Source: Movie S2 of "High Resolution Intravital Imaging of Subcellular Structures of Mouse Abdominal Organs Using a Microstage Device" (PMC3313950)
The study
The authors image abdominal organs of living, anaesthetised mice with an upright laser scanning microscope and a thin stick-type water-immersion objective (27x, 0.67 NA). They built a 'microstage', a small metal support on which a portion of the exposed organ is placed and raised slightly above the body, and test how it affects imaging. Breathing (about once every 1-2 s) and heartbeat (about 10 per s) move these organs.

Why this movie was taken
It compares liver imaged without (top row) and with (bottom row) the microstage, using the same acquisition settings. The mouse is GFP-LC3 transgenic. Left, green: liver cells; GFP-LC3 marks autophagic membranes (phagophores and autophagosomes) as dots about 1 µm across. Right, red: vasculature, filled with an injected near-infrared intravascular probe (AngioSense). Each row is a single z-plane scanned continuously at 0.9 Hz for about 53 s (48 frames, about 1.1 s apart). Only brightness and contrast were adjusted; frames were not aligned or selected. Scale bars 20 µm.

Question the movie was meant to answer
How do tissue motion and visible detail in the liver compare between the two rows over time?

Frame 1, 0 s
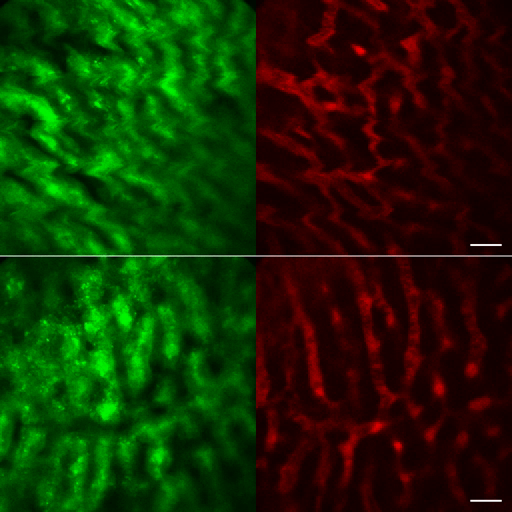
This is liver in a living mouse: hepatocytes stand in plates one or two cells thick, separated by sinusoids, the leaky capillaries that bring them blood. GFP-LC3 fills the hepatocyte cytosol diffusely and concentrates into dots where lipidated LC3 sits on phagophores and autophagosomes, the membranes that enclose cytoplasm for lysosomal breakdown. AngioSense marks plasma, so it outlines the sinusoids. The liver lies against the diaphragm, close to the heart, and both push on it; the experiment asks whether raising a lobe portion on the microstage uncouples it from that push.

Without the support, the tissue is moving as it is scanned. Sinusoids and hepatocyte plates share the same zigzag edges, about 5 µm wide and nearly six within one roughly 1.1 s scan. That fits a heartbeat near 5 per second, about half the rate expected and plausible under anaesthesia; breathing would add at most about one displacement. LC3 dots are drawn into short oblique streaks. On the microstage, sinusoids run smoothly between hepatocyte plates and join a cross-running vessel, and many LC3 dots stay discrete. Dark mottling inside the sinusoids is probably blood cells excluding the plasma probe. These are different fields, so the clearer dots do not show more autophagy.

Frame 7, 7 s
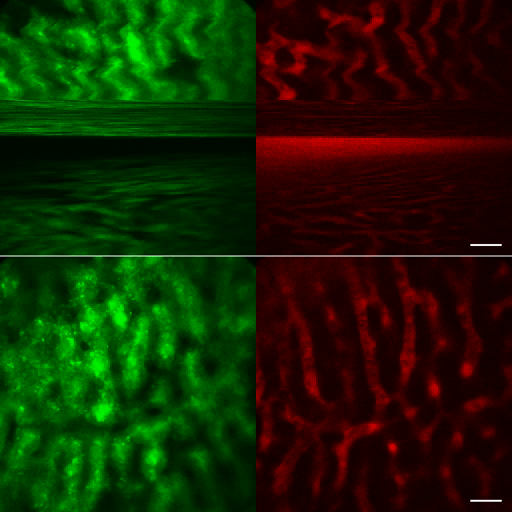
Breathing now adds to the heartbeat. Without the support, a probable inspiratory push interrupts the scans at 1 s and 7 s: the hepatocyte plates sweep into streaks for about 0.15 s, then GFP-LC3 vanishes while AngioSense gives a smooth glow with no sinusoid outlines. The focal plane has left the hepatocytes, probably for probe-containing fluid above the lobe or, less likely, a large vessel. The tissue returns more slowly, still stretched as the scan after 1 s begins. The two surges lie about 5 s apart, so these breaths look rarer than the expected 1-2 s, perhaps from deep anaesthesia. Heartbeat zigzags persist between them. Before the second, the sinusoids and hepatocytes also slide sideways, about 20 µm by 6 s and some 10 µm more by 7 s, while staying in view; the cause is unknown.

The microstage lobe is not fully isolated: one surge at 3 s shears its sinusoids, but hepatocytes stay in view and the same pattern is back by the next scan. It has drifted only about 3 µm by 7 s, with LC3 dots still discrete, so loss of signal in the unsupported liver reflects displacement, not autophagosome turnover.

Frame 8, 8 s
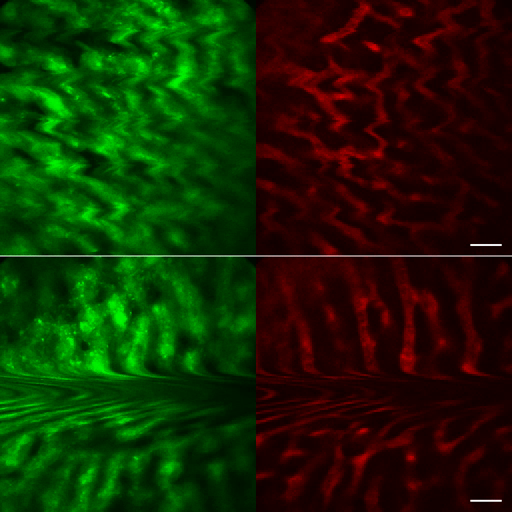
A breath now reaches the microstage lobe, just over 4 s after its 3 s surge, a slow rhythm like that of the unsupported liver, which supports respiration as the cause. Its hepatocytes and LC3 dots sit where they were at 7 s until midway through the scan. The sinusoids are then thrown sideways almost at once, reverse, and return more slowly over about 0.25 s, as expected if a quick inspiratory push is followed by elastic recoil. GFP-LC3 dims toward one side at the peak, so the lobe probably also leaves focus there, but its signal never disappears entirely. Structures are still roughly 10 µm off position late in the scan.

The unsupported hepatocytes and sinusoids are back in focus but remain zigzagged, with many LC3 dots smeared. There are again about six zigzags per scan, consistent with a heart rate near 5 per second.

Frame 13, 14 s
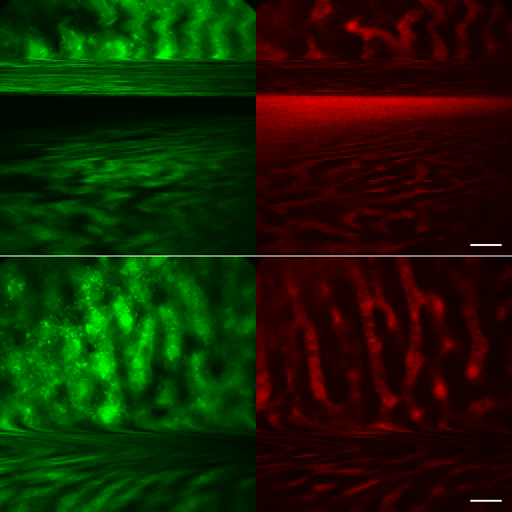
Breathing returns at 14 s, after a quiet stretch in which the heartbeat alone moved the unsupported liver. Its sinusoids and hepatocyte plates had settled by about 9 s, roughly 10 µm from where they lay at 8 s, so recoil after the 7 s breath was slow. They then moved only 4-5 µm per scan and kept nearly the same zigzags until 12 s, each set about 0.14 beat later than the last, so the heart makes close to six beats per scan. The new breath again streaks the hepatocytes for about 0.15 s, then replaces GFP-LC3 with diffuse AngioSense. That glow fades over a similar time as dim, stretched plates reappear, so the tissue probably slides back into focus gradually.

The microstage lobe was straight again by 9 s but about 5 µm from its 7 s position, and it crept only 1-3 µm by 12 s with LC3 dots discrete. Its own surge comes late in the 14 s scan, nearly 6 s after the last, shearing and dimming hepatocytes without losing them. The rows are separate recordings, so this near-coincidence is chance.

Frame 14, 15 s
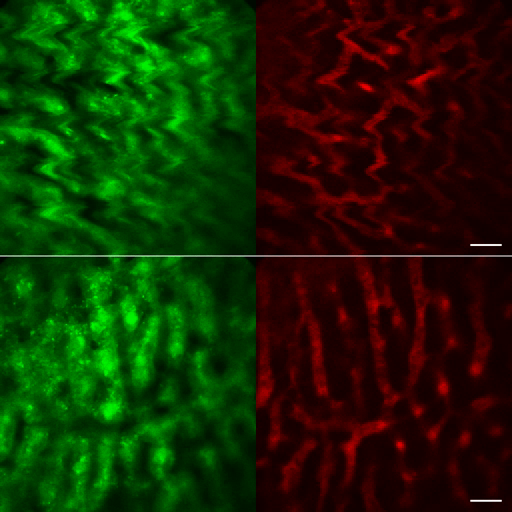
The unsupported liver has swung back into focus, but it is far from where it was and the heartbeat still drives it. Hepatocytes and sinusoids fill the scan again, so GFP-LC3's disappearance at 14 s was again the tissue leaving the plane. The branched sinusoids seen just before the breath now lie roughly 35 µm away, more than a second after the push, so sideways recoil is far slower than the return to focus. Zigzags recur five to six times per scan, supporting a heart rate near 5 per second. LC3 dots resolve in one patch, probably scanned while the tissue paused between pushes; elsewhere many become oblique streaks.

The microstage lobe has nearly recovered. Its cross-running vessel and the hepatocyte plates beyond it reappear intact. Sinusoids scanned early sit about 5 µm from their pre-breath positions, while those scanned later are only about 2 µm off. The lobe is therefore probably still recoiling, with a slower tail than the 0.25 s return I described, yet LC3 dots stay discrete because this creep is gentle.

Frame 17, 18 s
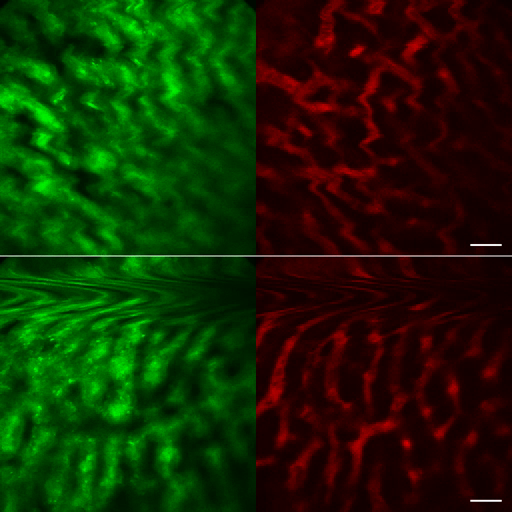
A breath reaches the microstage lobe again early in the 18 s scan, less than 4 s after its last, so the breaths come irregularly, at intervals of about 4, 6 and 4 s so far. Through 17 s its hepatocytes and sinusoids held position, with LC3 dots discrete. The push then shears both within about 0.1 s and largely reverses over the next 0.2 s. Hepatocytes dim along one side at the peak, probably leaving focus, but never vanish. Late in the scan, the cross-running vessel and nearby hepatocytes still sit about 4-5 µm off position, which supports a slow elastic tail after the fast recoil.

The unsupported liver takes no breath here, yet it does not come to rest. Its hepatocytes and sinusoids creep together by nearly 20 µm in one direction from 15 to 18 s. This carries them back toward their positions before the 14 s breath, leaving about 15-20 µm to go, so slow relaxation after that breath is more likely than a sliding lobe. Heartbeat zigzags continue, and many LC3 dots remain smeared.

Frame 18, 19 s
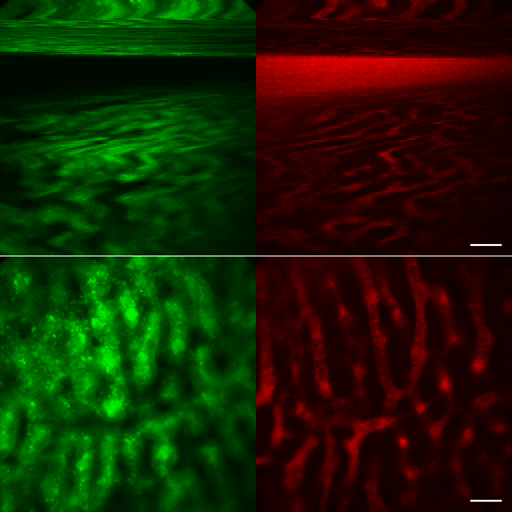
The next breath lifts the unsupported liver out of the focal plane, about 5 s after the one at 14 s. Hepatocytes and sinusoids first shear into fine streaks for about 0.15 s. GFP-LC3 then disappears within milliseconds for over 0.1 s while AngioSense glows evenly, brighter than the sinusoids and without blood-cell mottling. This glow lingers on the side where hepatocytes return later, as if a tilted lobe surface were sliding back through focus, which strengthens the case for probe-containing fluid above the lobe over a large vessel. Stretched plates return over roughly 0.25 s, and heartbeat zigzags then reappear. Hepatocytes stay dim to the end of the scan, so axial recoil is probably incomplete.

The microstage lobe takes no breath. Its sinusoids are straight again and mottled, probably by blood cells, and LC3 dots are discrete. Hepatocytes near the cross-running vessel creep back a further 2-4 µm, extending the slow recoil begun at 18 s.

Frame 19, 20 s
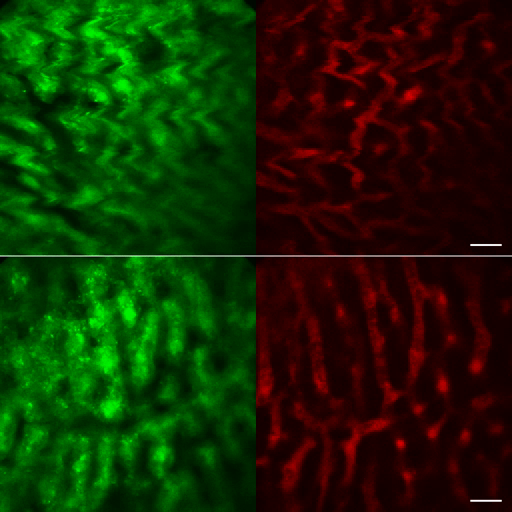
The unsupported liver is back in focus, but it lies far from its pre-breath position and the heartbeat still drives it sideways. Hepatocytes are bright again over most of the field and AngioSense once more outlines branching sinusoids, so the dimming late in the 19 s scan was incomplete axial recoil that resolved within about a second. Sideways recoil is slower: the sinusoids sit about 30 µm from where they were at 18 s, displaced the same way as after the 14 s breath. Hepatocytes scanned last remain dim on one side, probably because the lobe is tilted there. Sinusoids and plates share about six zigzags, still consistent with a heart rate near 5 per second. A few hepatocytes show LC3 dots as separate points, while neighbours scanned during a push show short oblique streaks; that difference reflects motion timing, not autophagosome number.

The microstage lobe takes no breath. Its sinusoids and hepatocytes shift together by only about 1-2 µm, probably the end of the slow recoil after the 18 s breath. Plates stay straight and many LC3 dots remain discrete, though some look slightly softer, perhaps from a small change in depth.

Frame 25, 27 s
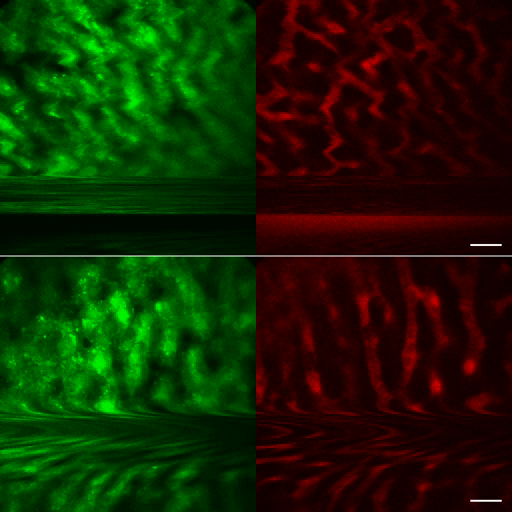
A breath again lifts the unsupported liver out of focus, between 8 and 9 s after the last, its longest pause so far. Hepatocytes streak for about 0.15 s, then GFP-LC3 disappears beneath a smooth AngioSense glow that fades as dim tissue returns. Before this, sinusoids and hepatocytes held position within several micrometres from 21 to 24 s, shifted about 15 µm by 25 s and a further 40-45 µm, in a different direction, by 26 s, then partly returned by 27 s. With no streaking or lost focus, this was probably a sideways slide, like the one before the 7 s breath and perhaps from gut movement, rather than a full breath.

The microstage lobe breathes twice, at about 24 and 27 s; with earlier surges, its intervals range from about 4 to 6 s. Each breath shears its sinusoids, but GFP-LC3 never vanishes, and after the first one the vessels straighten within the same scan. By 27 s, before the second push, sinusoids had drifted about 4 µm and one had faded, suggesting slight depth change, yet LC3 dots stayed discrete.

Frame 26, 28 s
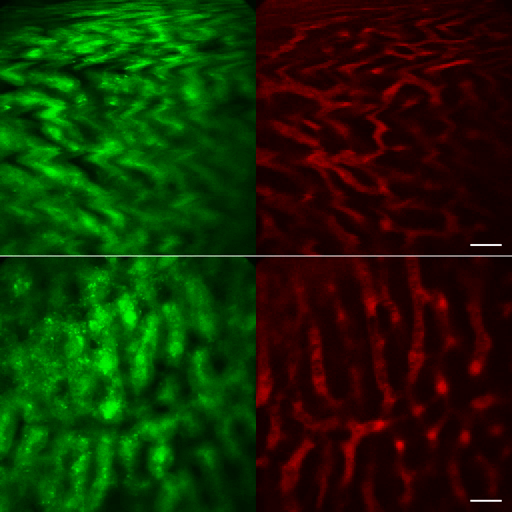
Both lobes are recoiling from the breaths at 27 s, and the supported one finishes first. In the unsupported liver, hepatocytes and sinusoids are back in focus but stay stretched for the first 0.2-0.3 s of the scan, so recovery takes over half a second from the start of the push. Heartbeat zigzags then reappear. The slant of the plates scanned later is the same as in quiet scans, so it belongs to the tissue and is no sign of creep. LC3 dots resolve only in a few hepatocytes, most likely those scanned between pushes.

On the microstage, sinusoids and plates are already straight when the scan begins, about 0.4 s after the push. They lie 4-5 µm from where they were just before it, and the sinusoid that had faded is again continuous and mottled, probably by blood cells. The breath therefore probably reset a small depth drift rather than adding to it. LC3 dots remain discrete.

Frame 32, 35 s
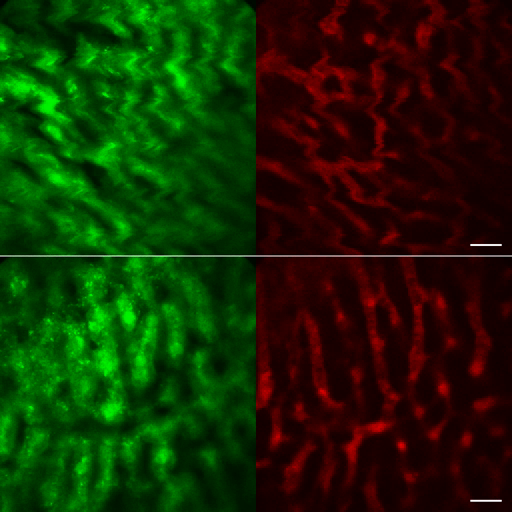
Both lobes take one breath in this interval, and the unsupported lobe again recovers more slowly. Before its breath, the unsupported hepatocytes and sinusoids carry heartbeat zigzags and wander together by roughly 5-10 µm between scans. Late in the 33 s scan they streak for about 0.15 s and leave focus, nearly 6 s after the last breath. A residual AngioSense glow and stretched plates open the 34 s scan. By 35 s the branching sinusoids lie within about 5 µm of their 28 s positions, so the recoil is largely elastic and the lobe has not slid away. LC3 dots still smear in many hepatocytes.

The microstage lobe takes its breath as the 32 s scan begins, just under 4 s after its last. Its sinusoids bend and largely straighten within that scan, and GFP-LC3 persists. By 35 s they sit about 2 µm off, with one sinusoid's connecting arch clearer and part of the cross-running vessel fainter. The focal depth or tilt has probably changed slightly, so breaths do not always reset depth, as I suggested at 28 s. LC3 dots remain discrete.

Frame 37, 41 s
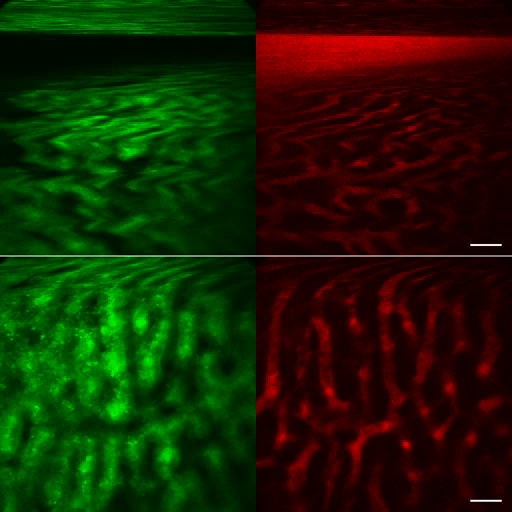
A breath at 41 s ends a quiet stretch in which only the heartbeat moved the unsupported lobe. From 35 to 39 s its ring of sinusoids drifted by about 9 µm in all and by no more than about 6 µm between scans, steadier than before, with similar zigzags from scan to scan. The push then comes 7 s after the last. Hepatocytes are already streaking as the scan opens, then lose GFP-LC3 for about 0.15 s beneath an AngioSense glow. That glow again lingers where hepatocytes return later, supporting a tilted lobe. Stretched plates recoil over roughly 0.35 s, and LC3 dots remain unresolved for nearly the whole scan.

The microstage lobe breathes twice, early in the 36 s scan and at the very end of the 39 s scan, so its intervals are now a fairly regular 4-5 s. The first push sweeps sinusoids sideways and dims hepatocytes on one side, but they straighten within the scan. The second leaves them bent for about 0.2 s at 41 s. They then lie 2-4 µm from their 35 s positions, probably still recoiling, yet LC3 dots are discrete.

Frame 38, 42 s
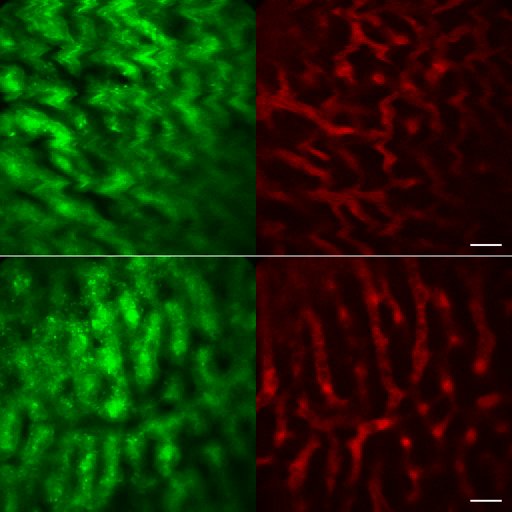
Both lobes settle after their breaths, but only the supported one comes to rest. The unsupported hepatocytes and sinusoids are back in focus from the start of the scan, with no stretching left, so GFP-LC3's loss at 41 s was again displacement. They still lie about 30 µm from their 39 s positions, displaced the same way as after the 14 and 19 s breaths, so sideways recoil again lags behind the return to focus. The heartbeat still jogs them into roughly six zigzags. LC3 dots resolve only in small patches, probably scanned between pushes, and are short oblique streaks elsewhere. Hepatocytes scanned last are dim on one side, as they are in quiet scans too, which fits a tilted lobe better than incomplete axial recoil.

The microstage lobe takes no breath. Sinusoids scanned early lie up to 7-10 µm from where that part of the 41 s scan caught them, whereas the cross-running vessel and plates beyond it have moved only about 1-2 µm. Its recoil was therefore probably almost over about 0.6 s into the 41 s scan, with little creep since. One long sinusoid is now wider and mottled, probably with blood cells, as focus there recovers, and LC3 dots remain discrete.

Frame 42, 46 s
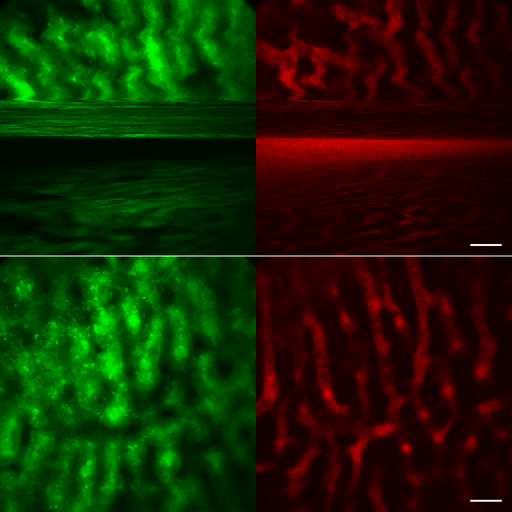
The unsupported lobe slides sideways and is then lifted out of focus by a breath. Its sinusoids first recoil, by 8-10 µm up to 43 s and nearly 20 µm more by 44 s. The branching group then moves roughly 30 µm between 44 and 45 s, past its earlier resting position, and partly returns by 46 s. Hepatocytes stay in view, so this resembles the slides before the 7 and 27 s breaths and is probably gut or abdominal-wall movement. The breath comes about 6 s after the last: hepatocytes streak for about 0.15 s, lose GFP-LC3 for over 0.1 s beneath AngioSense glow, and are still dim and stretched about 0.4 s later.

The microstage lobe takes its breath late in the 44 s scan, about 4.5 s after its last, keeping the regular rhythm. Hepatocytes shear and dim but persist, and straighten about 0.15-0.2 s into the next scan. By 46 s sinusoids lie 3-4 µm from their 42 s positions. Their connecting arch is clearer and part of the cross-running vessel fainter, as at 35 s, suggesting another slight depth or tilt change, yet LC3 dots remain discrete.

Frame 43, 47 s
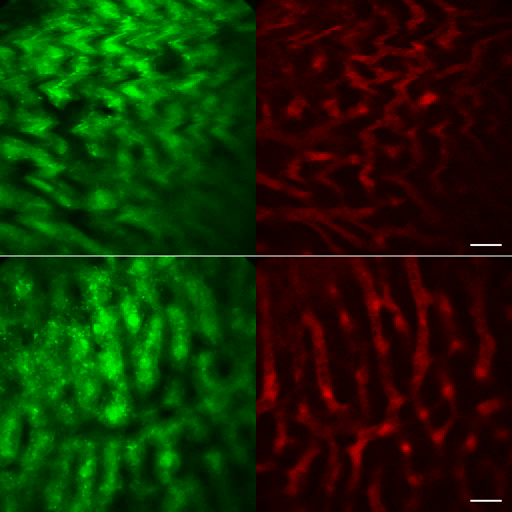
The unsupported lobe has regained focus but is still recoiling sideways about 0.7 s after its breath began. Hepatocytes bright with GFP-LC3 fill most of the field again and AngioSense outlines branching sinusoids, so the loss at 46 s was once more displacement. The branching sinusoids lie about 40 µm from where they were at 44 s, displaced the same way as after the 14, 19 and 41 s breaths, so the return to focus again comes well before sideways recovery. The heartbeat zigzags are back, but early in the scan they are drawn out obliquely, as if recoil were adding to each push. The dim side of the field is again consistent with a tilted lobe. LC3 resolves into dots only in small patches, and elsewhere is smeared.

The microstage lobe takes no breath and is nearly still: its sinusoids and plates stay within about 1 µm and LC3 dots remain discrete. Its 3-4 µm offset from 42 s has therefore persisted, making it more likely a new resting position than unfinished recoil.

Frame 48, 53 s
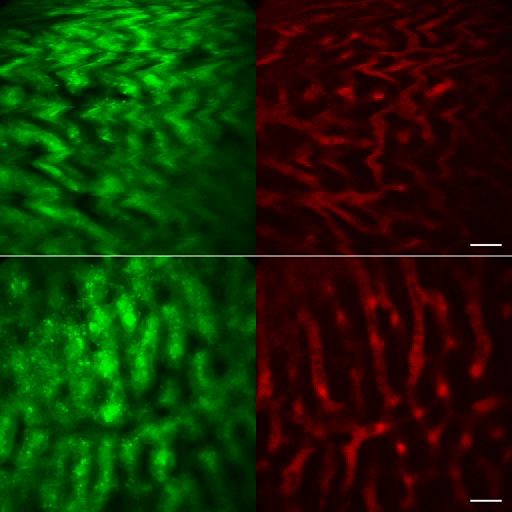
The unsupported lobe slides sideways, takes one more breath and recoils. Between 48 and 52 s its sinusoids and hepatocytes wander roughly 10-30 µm between scans without leaving focus. This fourth slide to precede a breath, after those before 7, 27 and 46 s, makes a respiratory contribution, perhaps abdominal-wall tone, about as plausible as the gut movement I suggested; breaths at 14, 19, 33 and 41 s had no such slide. Late in the 52 s scan, about 6 s after the last breath, hepatocytes streak for about 0.15 s, then lose GFP-LC3 beneath an AngioSense glow. At 53 s they are stretched early, then regain heartbeat zigzags. The sinusoids lie within 5-9 µm of their 48 s positions, which were also caught soon after a breath, so each push seems to leave the lobe in a similar displaced position.

The microstage lobe breathes once, midway through the 50 s scan, just over 5 s after its last. Hepatocytes shear and dim but persist, and plates are straight by 51 s. By 53 s sinusoids sit about 3 µm from their 47 s positions and the connecting arch is fainter, so the resting position I inferred was temporary. LC3 dots remain discrete: the support damps respiration without abolishing it and largely removes visible heartbeat motion.

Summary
Hepatocyte plates and sinusoids form a soft, elastic tissue that the heart and, probably, the diaphragm push on. Without support, heartbeat jogs plates and sinusoids about 5 µm sideways nearly six times per scan throughout. Breaths at about 1, 7, 14, 19, 27, 33, 41, 46 and 52 s streak the hepatocytes, then carry them out of focus, so GFP-LC3 vanishes beneath diffuse AngioSense signal. Focus returns within roughly half a second to a second, but after several breaths the sinusoids still lie 30-40 µm away and creep back over some seconds. Slower slides of about 20-45 µm occur around 6, 25, 44 and 48-52 s, from an unknown cause.

On the microstage, sinusoids stay straight between surges at about 3, 8, 14, 18, 24, 27, 32, 36, 39, 44 and 50 s. These shear and dim hepatocytes without removing them, and positions recover within about 5 µm. LC3 dots, which mark autophagic membranes, stay discrete between surges. Their smearing in the unsupported lobe reports motion, not autophagosome turnover.

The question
The movie answers clearly for these two fields. Without the microstage, no scan is free of heartbeat distortion (0, 15 and 53 s), breaths remove hepatocytes from focus (27 and 41 s), and LC3 dots resolve only in patches. With it, heartbeat zigzags are undetectable, sinusoids and many LC3 dots stay sharp (0, 15 and 53 s), and resting drift is a few micrometres. Breathing is damped, not abolished: surges still distort parts of scans (27 and 41 s). The general benefit is only partly shown, because each condition has one field, recorded separately, and breathing rate and depth may differ. Autophagy cannot be compared between rows.

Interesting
Breath-like surges come every 4-9 s and heartbeats about 5 per second, both slower than the background gives. Mice under ketamine/xylazine typically have about 200 heartbeats and 135 breaths per minute (PMC10911610), so this heart rate is plausible but the surges are very rare for breaths. Deep anaesthesia or cooling could explain this and might alter liver perfusion, or only the deepest breaths may show. I am confident of the surge timing and pulse rate, less of their causes; ECG, airflow and temperature recordings would test them.

A smooth AngioSense signal, brighter than most sinusoids after several breaths, appears when the unsupported lobe leaves focus (27 and 41 s). Probe may have leaked through the sinusoids or surgical wounds into fluid above the lobe. In the same study's pancreas movie, AngioSense also glows where unsupported tissue leaves focus. I am moderately confident; a large vessel or out-of-focus signal remains possible. Z-stacks, rinsing the surface and sampling the fluid would distinguish these.

On the microstage, LC3 dots cluster in some hepatocytes, while others have bright, diffuse GFP-LC3 and few dots, a pattern lasting from 0 to 53 s. Autophagy may vary between cells or lobular zones, and zonal regulation has been proposed (PMC3623826), but depth and tilt could mimic this, so confidence is low. Z-stacks with zonal markers, fasting and a lysosomal inhibitor would test it.

